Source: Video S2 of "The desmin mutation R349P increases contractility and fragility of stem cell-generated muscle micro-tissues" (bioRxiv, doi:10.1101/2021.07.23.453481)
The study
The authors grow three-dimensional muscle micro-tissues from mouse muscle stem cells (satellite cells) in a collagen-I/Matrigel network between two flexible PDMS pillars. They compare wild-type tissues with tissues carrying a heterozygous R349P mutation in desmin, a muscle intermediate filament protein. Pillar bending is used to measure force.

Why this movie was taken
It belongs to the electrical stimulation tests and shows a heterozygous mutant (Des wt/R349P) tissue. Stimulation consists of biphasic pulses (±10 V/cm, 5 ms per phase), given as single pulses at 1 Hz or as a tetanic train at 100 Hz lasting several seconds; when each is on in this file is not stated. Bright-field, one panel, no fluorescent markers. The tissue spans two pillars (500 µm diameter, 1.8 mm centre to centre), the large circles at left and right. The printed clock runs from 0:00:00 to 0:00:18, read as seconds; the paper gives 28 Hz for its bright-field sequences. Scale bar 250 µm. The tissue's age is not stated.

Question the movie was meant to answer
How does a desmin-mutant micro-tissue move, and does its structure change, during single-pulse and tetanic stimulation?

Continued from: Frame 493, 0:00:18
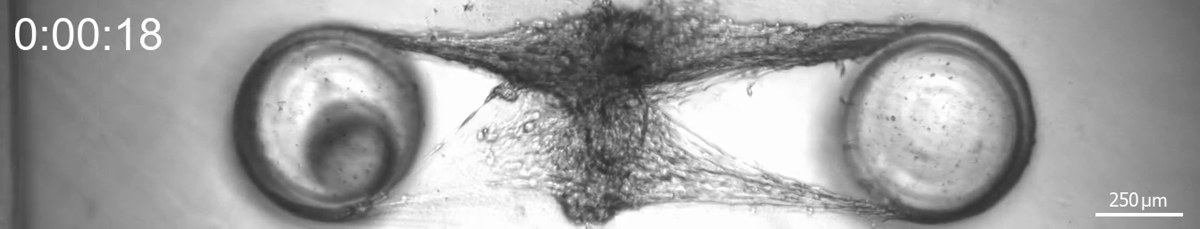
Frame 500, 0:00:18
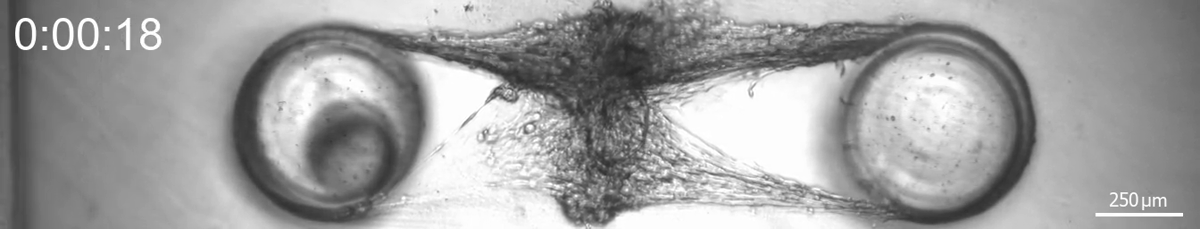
The mutant myotubes twitch once more and relax. The left pillar is drawn inward by about 25 µm from rest, mostly within one frame, then recoils; about 0.1 s after the peak some 8 µm remains, and by the end it is 3 to 4 µm from rest. The right pillar bends the opposite way by about 18 µm, so the tissue really shortens. A brief calcium pulse, quickly pumped back, fits this course, and the spacing again matches 1 Hz.

This is the largest twitch since the tetanus, about twice the first one after release and a little over half of those before it. The response is therefore recovering steadily, though the innermost position of the pillars has risen only from about 35 to 39 µm, so much of the gain reflects the outward return of the resting level. Bright-field cannot tell whether residual contraction is fading or the matrix is lengthening.

The dense flank stays continuous and the left-hand cells return to their displaced position, without a new tear.

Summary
Mouse myotubes and the matrix they have compacted pull on two spring-like pillars, whose recoil re-stretches the muscle. Most of the load appears to run through one continuous flank; the other is frayed on the left. The myotubes twitched about once per second from the start, each well-captured twitch bending the left pillar by about 46 µm and the right by 34 µm with quick relaxation. From late 0:00:03 to 0:00:11, about 7.6 s, they held a fused contraction, probably a tetanus sustained by high calcium and continuous cross-bridge cycling. It peaked at about 95 µm on the left and 63 µm on the right, then sagged smoothly by about a fifth. Release was prompt but incomplete. Twitches resumed 0.6 s later at about a quarter of their former size and grew to a little over half by the end.

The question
Partly answered. The mutant tissue twitches, fuses its contraction, relaxes and can be activated again. In each twitch the outer left arm moves almost rigidly with its pillar, while the central body and right arm shorten. The main flank survives without an open tear, and no sudden pillar jump marks a rupture. Structure does change: after the tetanus the pillars rest further in than at 0:00:00 (about 23 µm left and 17 µm right at first, 14 and 11 µm at the end), and left-hand cells stay 30 to 45 µm closer to the centre, further than their pillar. The end of the left arm has therefore lengthened. The link between the swellings of the thin strand fades from view late in the tetanus, but the swellings keep nearly the same spacing, so a break there is not shown; slack or defocus is likelier. The authors report rupture of single fibres in surviving mutant tissues; here it may be hidden in the yielding left arm. Without stimulus markers and replicates, this movie alone cannot attribute the change to desmin R349P, and bright-field cannot show sarcomere injury.

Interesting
1. During the plateau the left pillar moved outward by about 20 µm while the left arm's cells crept inward by about 10 to 15 µm, so fibres, matrix or attachments near that pillar stretched. Fairly sure of the movement, unsure what yielded. R349P muscle fibre bundles from mice are unusually prone to rupture when stretched (PMC5431221), which makes fibre failure plausible. The companion movie S1, whose intact tissue is wild-type by exclusion, sagged by only about 6% over 5 s, against about 19% here in the same time; mutant S3 sagged by more than a third over 8 s. Labels for membrane and collagen could locate the failure.

2. The tissue kept a shorter resting length for at least six seconds after release, recovering ever more slowly. In S1 only about 2 µm remained after 3.5 s. Matrix rearrangement or residual cross-bridges could explain this. Follow recovery for minutes, then block myosin and see whether the pillars return.

3. Twitches after the tetanus rose from about 12 to 25 µm on the left, against 46 µm before. S1 also fell, from about 26 to 13 µm, and regained 17 µm within about 3.5 s, so depression itself is not specific to the mutant, though the drop is deeper here. Post-tetanic twitch depression is also known in rat slow motor units (PMC10847422). Part of the mutant's gain is the falling resting level. Reduced calcium release or sensitivity, fewer responding myotubes or lost force transfer are possible. Record calcium and force together under marked pulses, in several tissues of both genotypes.

